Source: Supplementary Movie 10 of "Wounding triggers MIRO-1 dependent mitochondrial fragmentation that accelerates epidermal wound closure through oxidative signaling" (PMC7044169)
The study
The authors wound the epidermis of living adult C. elegans with a laser or a needle, image mitochondria and other structures in the skin, and use mutants to ask how mitochondria respond and whether this matters for wound closure.

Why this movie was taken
MIRO-1 is a Rho GTPase of the outer mitochondrial membrane, known as an adapter for transport along microtubules, so the authors imaged both structures together around a wound. This animal is a miro-1 mutant (tm1966 in the related figure); a companion movie appears to show wild type. Top left: mitochondria (mito::crimson). Top right: microtubules (GFP::tbb-2, a tubulin). Bottom left: merge, mitochondria red, microtubules green. Bottom right: labels and clock. The clock runs from 00:00 to 02:08, apparently min:s, so about 2 s per frame over 65 frames. The wound is probably made by laser; its exact type and moment are not stated. The scale bar is probably 10 µm, as in the related figure.

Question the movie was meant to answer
In an epidermis lacking normal miro-1, how do mitochondria and microtubules each look before and after wounding, where, and when, if anything changes?

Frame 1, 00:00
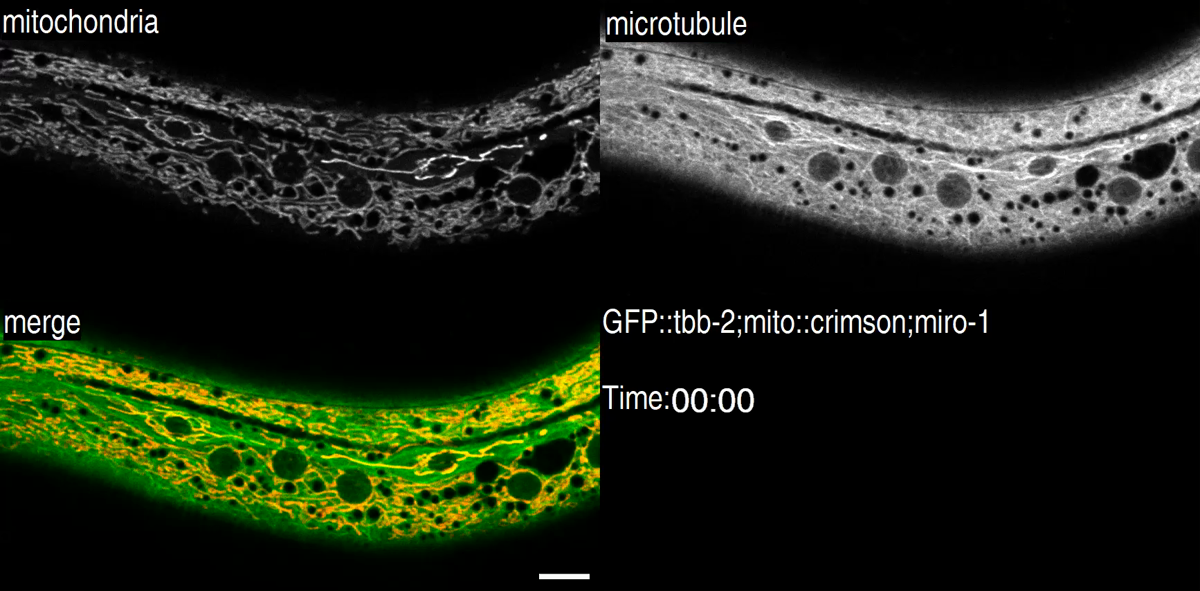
The adult epidermis here is mostly the syncytium hyp7, a thin sheet of shared cytoplasm under the cuticle, so mitochondria and signals can spread without crossing cell borders. Large round nuclei, which contain less GFP::TBB-2 than the surrounding cytoplasm, lie within it among many small vesicles or droplets that exclude tubulin. The narrower band with smaller oval nuclei and a few very bright, long mitochondria is probably the lateral seam. The dark stripe beside it, lacking both markers, may be the excretory canal.

The epidermis appears unwounded: no gap or local disruption interrupts either marker. Mitochondria form long, branched, often connected tubules that wrap around nuclei and droplets, so at rest this miro-1 mutant still maintains an extended network. Microtubules form a fine mesh over a haze that probably includes unpolymerised tubulin, with stronger bundles running lengthwise along the probable seam, where the mitochondria also align. The GFP::TBB-2 view repeats the outlines of mitochondria almost everywhere, probably because some mitochondrial signal crosses channels, so only lines without a mitochondrial counterpart are safe to call microtubules.

In other systems, Miro couples mitochondria to microtubule motors and, through its calcium-binding EF hands, can link calcium rises to changes in mitochondrial movement or shape. Epidermal wounding is known to trigger a calcium rise. The test is whether mitochondria lacking normal MIRO-1 keep this tubular form after injury or fragment, and whether any change follows microtubule loss or occurs while microtubules persist.

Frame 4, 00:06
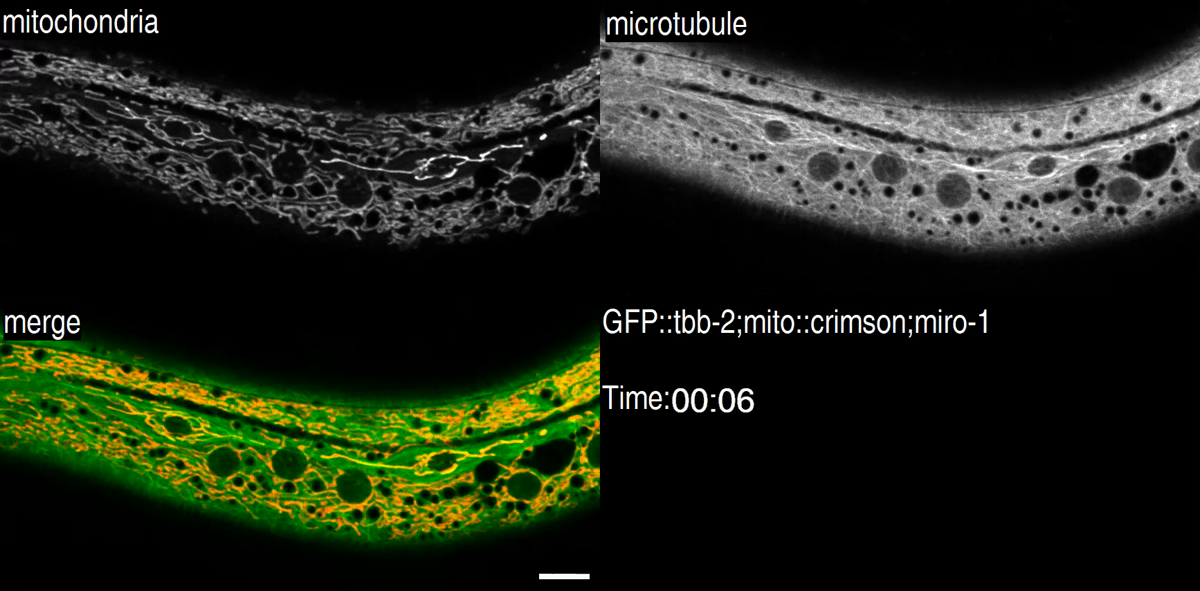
The epidermis is still at its resting baseline, with no wound visible by 00:06. The mitochondria keep the same branched tubules around the same nuclei and droplets, and the long, bright ones along the probable seam neither break, round up nor travel noticeably. Six seconds is too short to judge slow transport or occasional fission and fusion, but it does show that the mutant network is not fragmenting spontaneously on the scale of seconds, which gives a stable reference for any abrupt change later.

The microtubule bundles along the seam and the fine mesh in hyp7 also persist. GFP::TBB-2 dims slightly across the whole epidermis, while individual filaments stay at least as distinct. Because this loss is even and has no local origin, it is probably photobleaching rather than depolymerisation, which would be expected to erase filaments and add to the diffuse tubulin.

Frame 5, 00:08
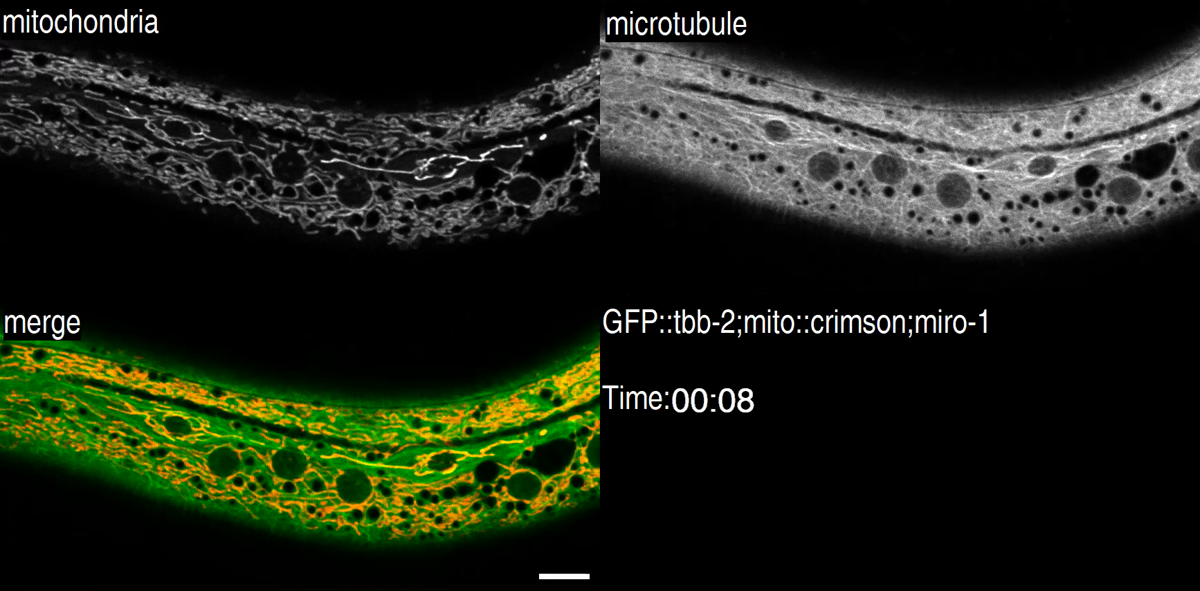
The epidermis still shows no response to wounding at 00:08: no gap, local loss of signal or distortion interrupts either marker. In hyp7 and the probable seam, the mitochondria keep their branched tubules around the same nuclei and droplets, and the long, bright ones neither fragment nor shift noticeably. The lengthwise microtubule bundles and those bordering the oval seam nucleus also persist.

Within the finer hyp7 mesh, some filaments look slightly different after 2 s, with no preferred place or direction. Microtubule growth and shrinkage could contribute, since dynamic plus ends typically move by a fraction of a micrometre in that time, but slight focus changes or image noise would look the same. Nuclei and droplets hold their positions, so the tissue is not contracting or being pulled toward any point. This extends the resting baseline in the miro-1 mutant, but says nothing yet about its response to injury.

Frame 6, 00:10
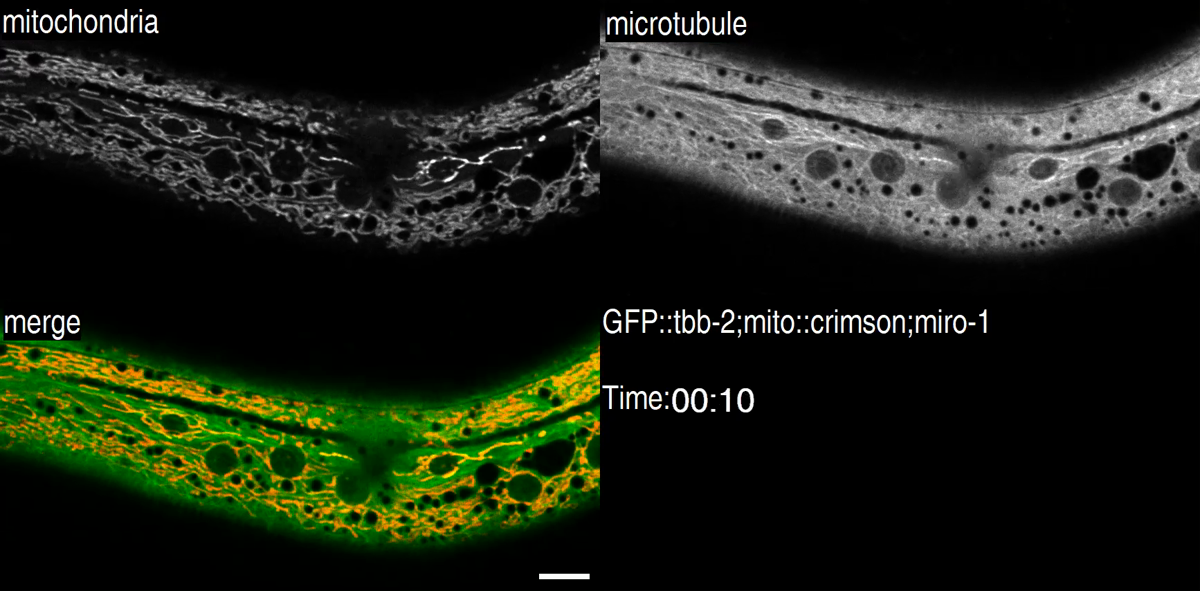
The epidermis has now been wounded, between 00:08 and 00:10, at the probable seam and canal beside a large hyp7 nucleus. Mitochondrial tubules disappear from a patch extending into hyp7 across the canal, and the long seam mitochondrion loses its middle, leaving separated ends. The abrupt, local change suggests direct laser damage. A faint, even mito::crimson haze fills the part of the patch across the canal, probably matrix marker spilling from ruptured mitochondria, though displacement out of focus could also blur the signal.

The same injury interrupts the seam's microtubule bundles and replaces the fine mesh with haze. GFP::TBB-2 is dimmest at the centre but persists across much of the mitochondria-poor patch, so cytoplasm or released tubulin probably remains there. The adjacent nucleus becomes brighter and less sharply bounded, perhaps because tubulin is entering through a damaged envelope.

Some surviving seam mitochondria near the wound look beaded, possibly an early shape response, but most hyp7 mitochondria just beyond it remain tubular. Within 2 s of injury, this miro-1 mutant shows no widespread fragmentation, and microtubules farther away persist.

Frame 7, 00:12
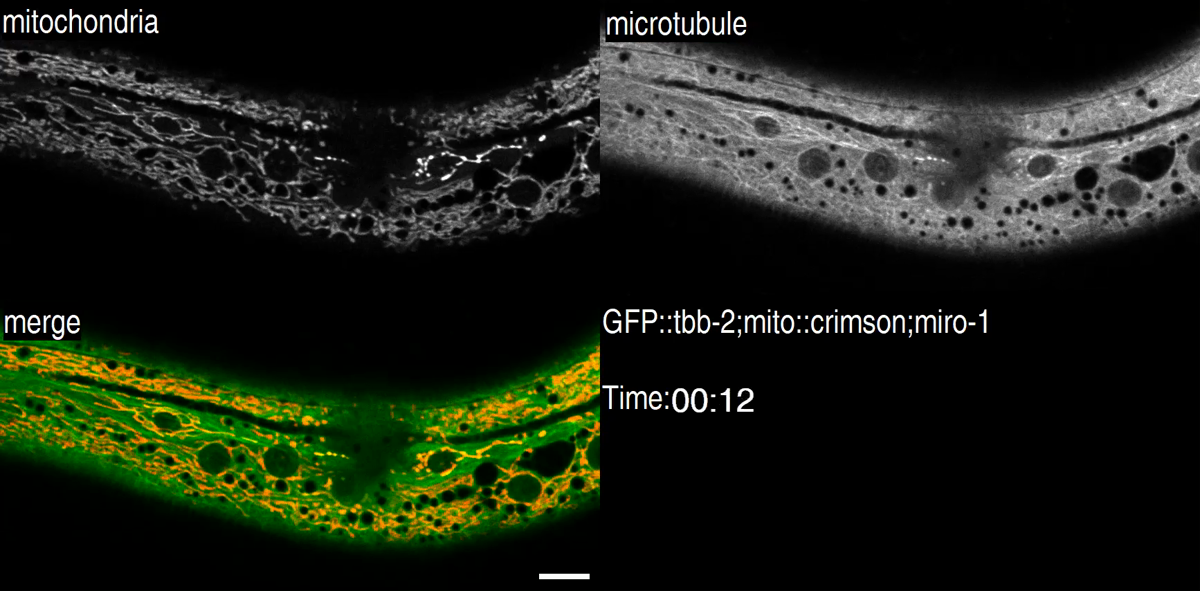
Mitochondria bordering the wound are now breaking up or beading within about 2 s of the injury, which strengthens the earlier hint. The surviving seam mitochondrion becomes a row of bright dots, those around the oval seam nucleus on the other side grow more punctate, and dots line the gap across the canal in hyp7. Farther out, hyp7 mitochondria stay tubular, so the response is local so far. Calcium overload, swelling or direct damage could cause it. Beading alone does not prove division, but it shows that normal MIRO-1 is not required for this wound-edge change. The mito::crimson haze inside the gap has gone, as expected if spilled matrix marker has dispersed.

The tubulin-poor zone also widens across the canal and merges with the damaged nucleus's blurred edge, probably as cytoplasm leaks or mixes, or tissue leaves focus. Distant microtubules persist. The bright line beside the wound in the GFP::TBB-2 view beads exactly with the mitochondrion, so it is probably mitochondrial signal crossing channels, not a microtubule bundle. Tissue on that side slides away by 1.2 µm near the wound and slightly more, about 1.6 µm, far along the body. Recoil should be strongest at the edge, so body movement is the likelier cause.

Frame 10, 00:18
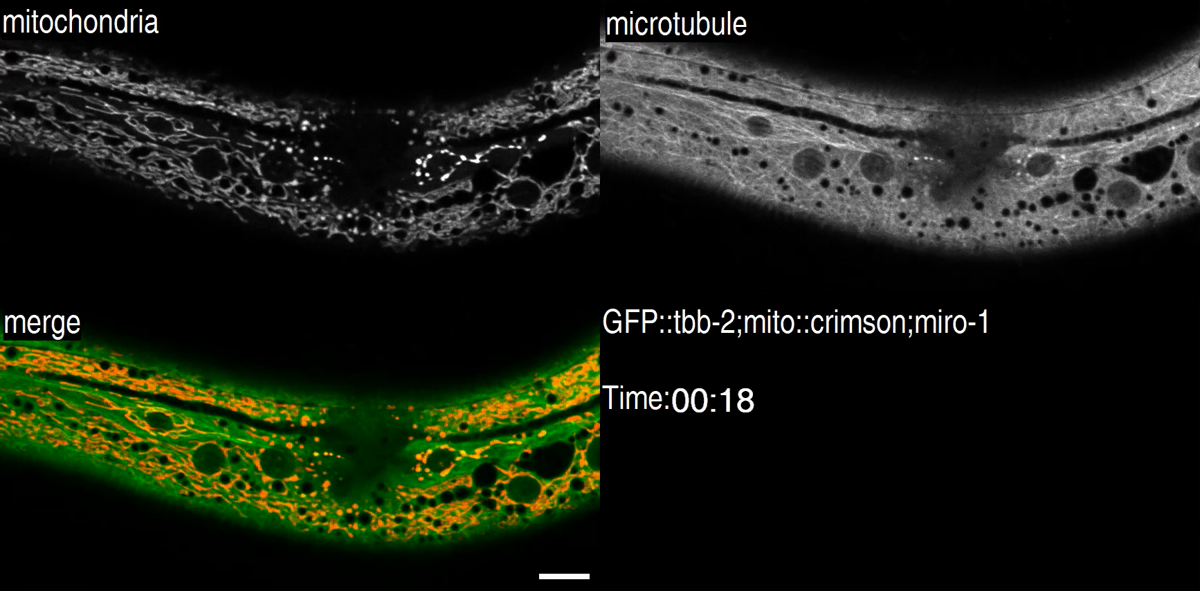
Mitochondrial fragmentation or beading is spreading outward from the wound, about 8 s after injury. Dots now replace tubules around the near side of the large hyp7 nucleus beside the wound and in hyp7 below it, while the beads around the oval seam nucleus become rounder and better separated. Mitochondria farther out remain tubular, so a local trigger such as calcium entry is plausible, though swelling or damage could do the same. Without normal MIRO-1, the response still advances beyond the initial gap.

Microtubule bundles remain visible up to that large nucleus, so some mitochondria break up without wholesale loss of nearby microtubules. The mesh right at the wound edge stays hazy. The damaged nucleus dims and merges with the tubulin-poor zone, probably as its contents and cytoplasm mix or leak.

On the side with the large nuclei the tissue keeps sliding away since 00:12, by about 0.6 µm at the wound edge but about 2 µm some 65 µm away, while the oval nucleus opposite barely moves. A shift that grows with distance fits stretching or movement of that half of the body, not recoil of the wound edge.

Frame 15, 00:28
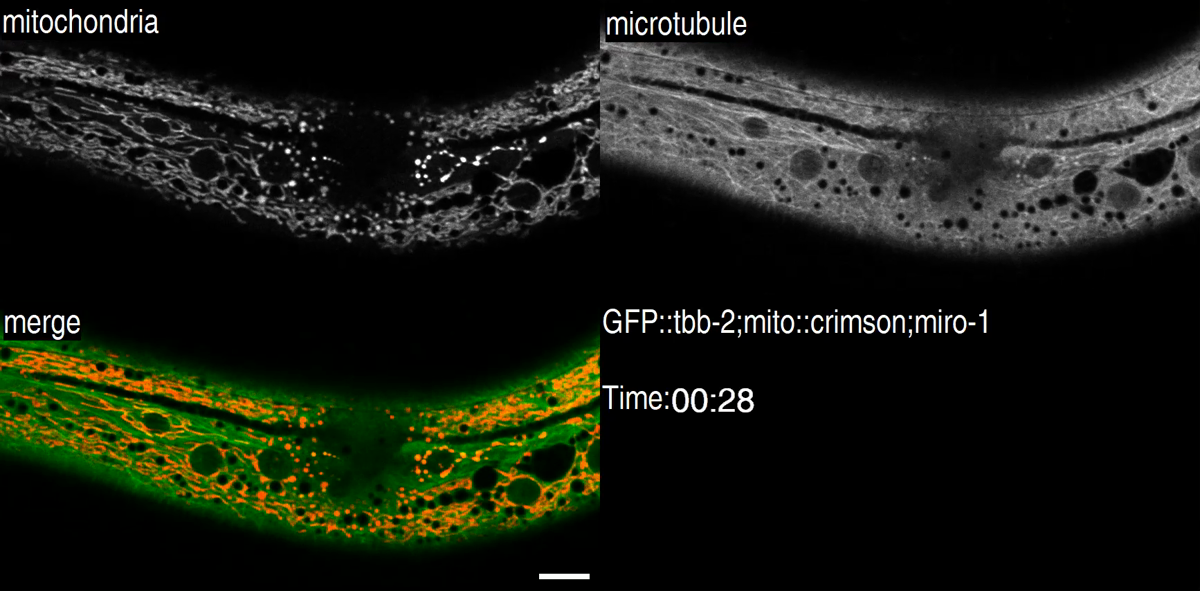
The mitochondrial response is now mostly consolidating rather than racing outward, about 18 s after injury. Around the oval seam nucleus, mitochondria become brighter, rounder, more distinct beads, some still joined by thin strands, while dots on both sides of the gap remain close to where they formed. Such rounding fits swelling or collapse of already broken tubules, perhaps driven by calcium. It now reaches nearly 20 µm from the wound centre. Beyond this border, hyp7 mitochondria are still tubular, so without normal MIRO-1 the change remains graded with distance from the wound.

Microtubules differ on the two sides. Bundles persist beside the beaded mitochondria around the oval nucleus, but toward the large nuclei the dots nearest the gap lie in a haze with few filaments, extending roughly 12 µm from the wound centre, so microtubules have probably depolymerised there. Mitochondria round up beyond that haze, which argues against microtubule loss as the general trigger. The tubulin-poor zone does not widen. Beside the oval nucleus, GFP::TBB-2 forms a brighter, blunt-ended tongue facing the wound, possibly the severed seam end rounding up or resealing, though it could be packed cytoplasm. The nearest intact large hyp7 nucleus loses contrast with the surrounding cytoplasm, perhaps from tubulin entry or a small focus shift. No wound closure is evident.

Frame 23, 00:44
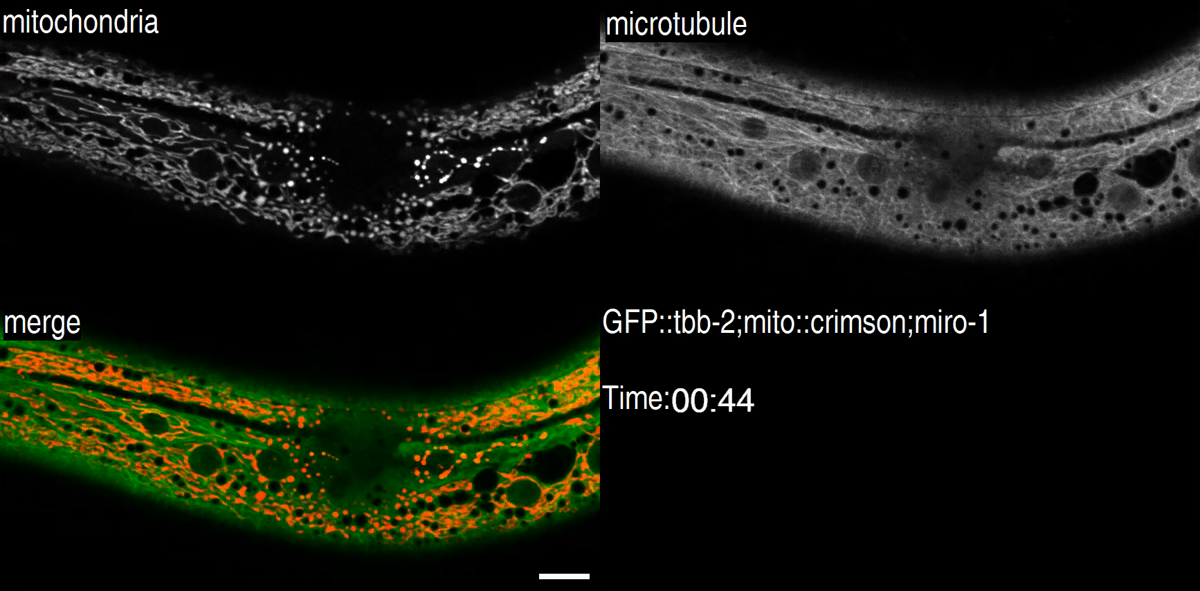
Mitochondrial change is slowing but still spreading, about 34 s after injury, with no sign of wound closure. Around the oval seam nucleus mitochondria remain rounded beads, a few still linked by thin strands, and those bordering the gap in hyp7 stay dotted without moving into it. In hyp7 below the large nuclei, over 20 µm from the wound centre, tubules among the droplets gather into conspicuously swollen bodies, the largest about 1.7 µm across. Elsewhere tubules persist. Outward spread through shared cytoplasm therefore continues without normal MIRO-1, although calcium is not measured here.

Microtubule bundles still run beside the beads on the oval-nucleus side. Toward the large nuclei, the filament-poor haze at the wound extends to roughly 16 µm from its centre, as though microtubules there are still depolymerising. Farther out, filaments stand out more against the haze, which recovering polymer could explain, but so could bleaching of diffuse tubulin and of mitochondrial signal in this view. The tongue of GFP::TBB-2 stays bright and blunt with a sharper outline, which favours a resealed or retracted seam end. A rounded, tubulin-poor body is clearer at the wound's inner edge, perhaps the damaged nucleus or a vacuole. No microtubules visibly regrow across the gap.

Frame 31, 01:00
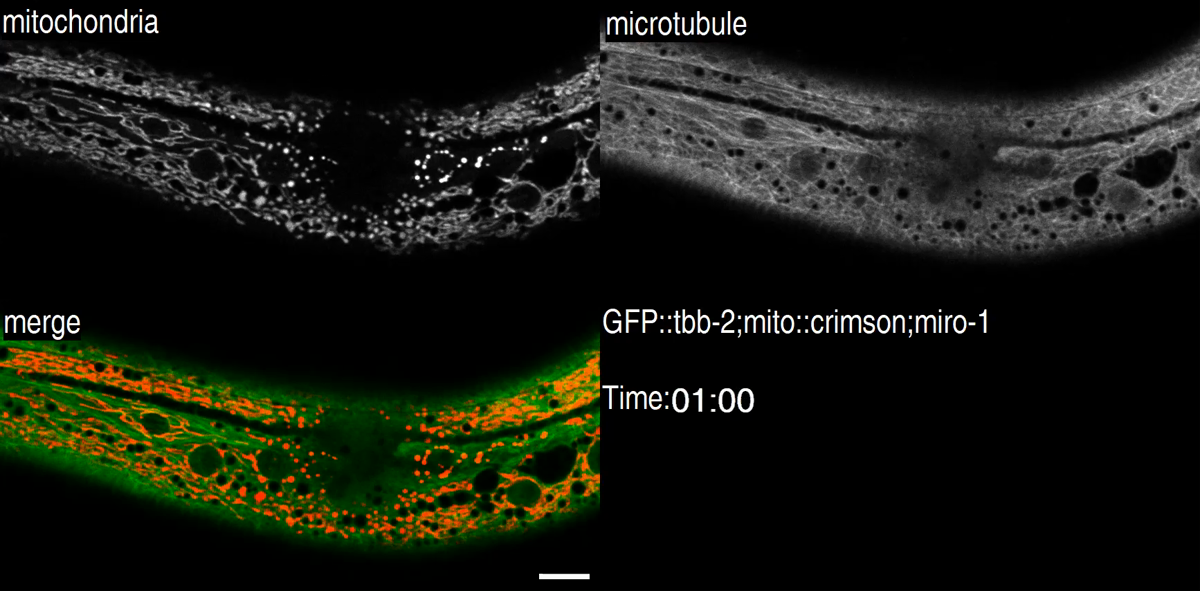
The wounded epidermis changes slowly about 50 s after injury. The beads around the oval seam nucleus and along both wound margins stay nearly stationary, but thin strands that still linked some of them have gone, and two neighbouring beads beyond that nucleus now touch as one dumbbell. Shape alone cannot show whether they fused. No mitochondria visibly enter the gap, and more distant hyp7 mitochondria remain mostly tubular.

Mitochondria that have swollen below the large nuclei now appear as holes in GFP::TBB-2: the largest holds less than half the signal of its surroundings. Cytoplasmic tubulin is excluded from an enlarged organelle, so this supports real swelling rather than blur, although fading mitochondrial signal in the GFP view adds to the contrast.

Microtubules farther out in hyp7 stand out more clearly, with filaments now crossing in front of some large nuclei whose edges soften. A slight focus shift toward the cuticle and loss of overlying haze could explain this without new polymer. Next to the wound on the side of the large nuclei, the haze still contains few filaments. The blunt seam tongue keeps its sharp outline without advancing, consistent with a resealed end, and the tubulin-poor zone shows no clear closure.

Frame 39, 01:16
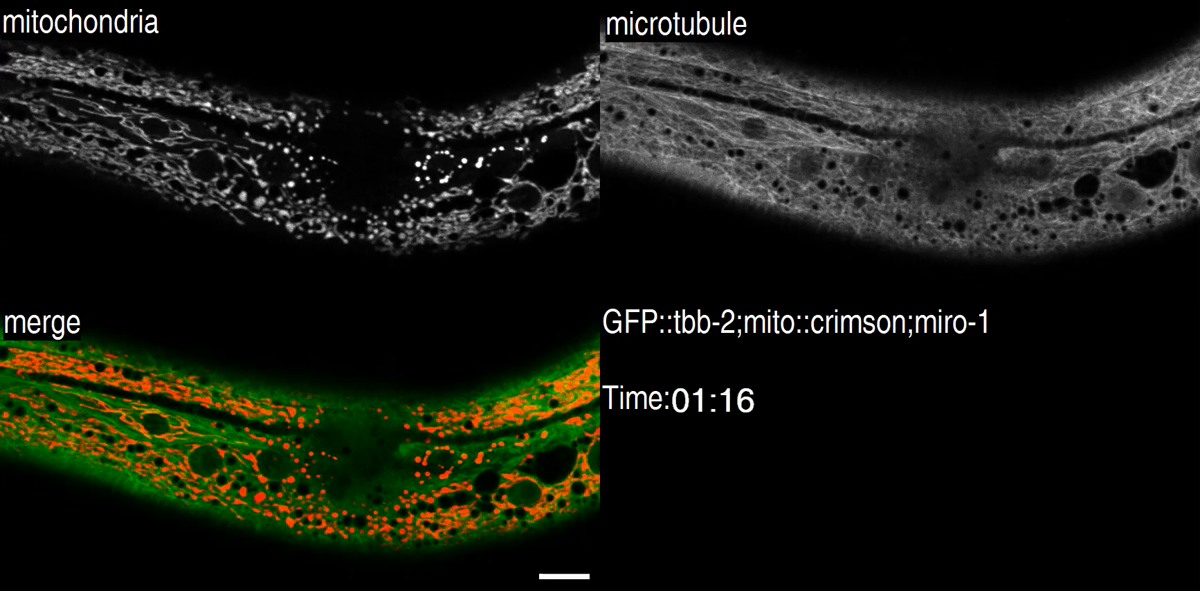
The mitochondrial response is still creeping outward about 66 s after injury, although the wound border itself is nearly stable. Beads around the oval seam nucleus and along both margins keep almost the same positions without entering the gap. Beyond them, hyp7 tubules shorten and thicken into rods and dots, most clearly across the canal from the oval nucleus and about 28 µm from the wound on the side of the large nuclei. A small focus change may exaggerate this, but the tubules around the far seam nucleus stay long and sharp. Fragmentation therefore spreads slowly in this miro-1 mutant rather than stopping with the early beads, and network repair is not visible.

The GFP::TBB-2 mesh becomes crisper between droplets partly because small round holes open in it where mitochondria have swollen, so the sharper pattern need not mean microtubule regrowth. The filament-poor haze persists at the wound on the side of the large nuclei, while bundles survive beside the beads around the oval nucleus. Mitochondria thus stay fragmented both with and without nearby microtubules. The blunt seam end does not advance, and the tubulin-poor zone shows no measurable closure.

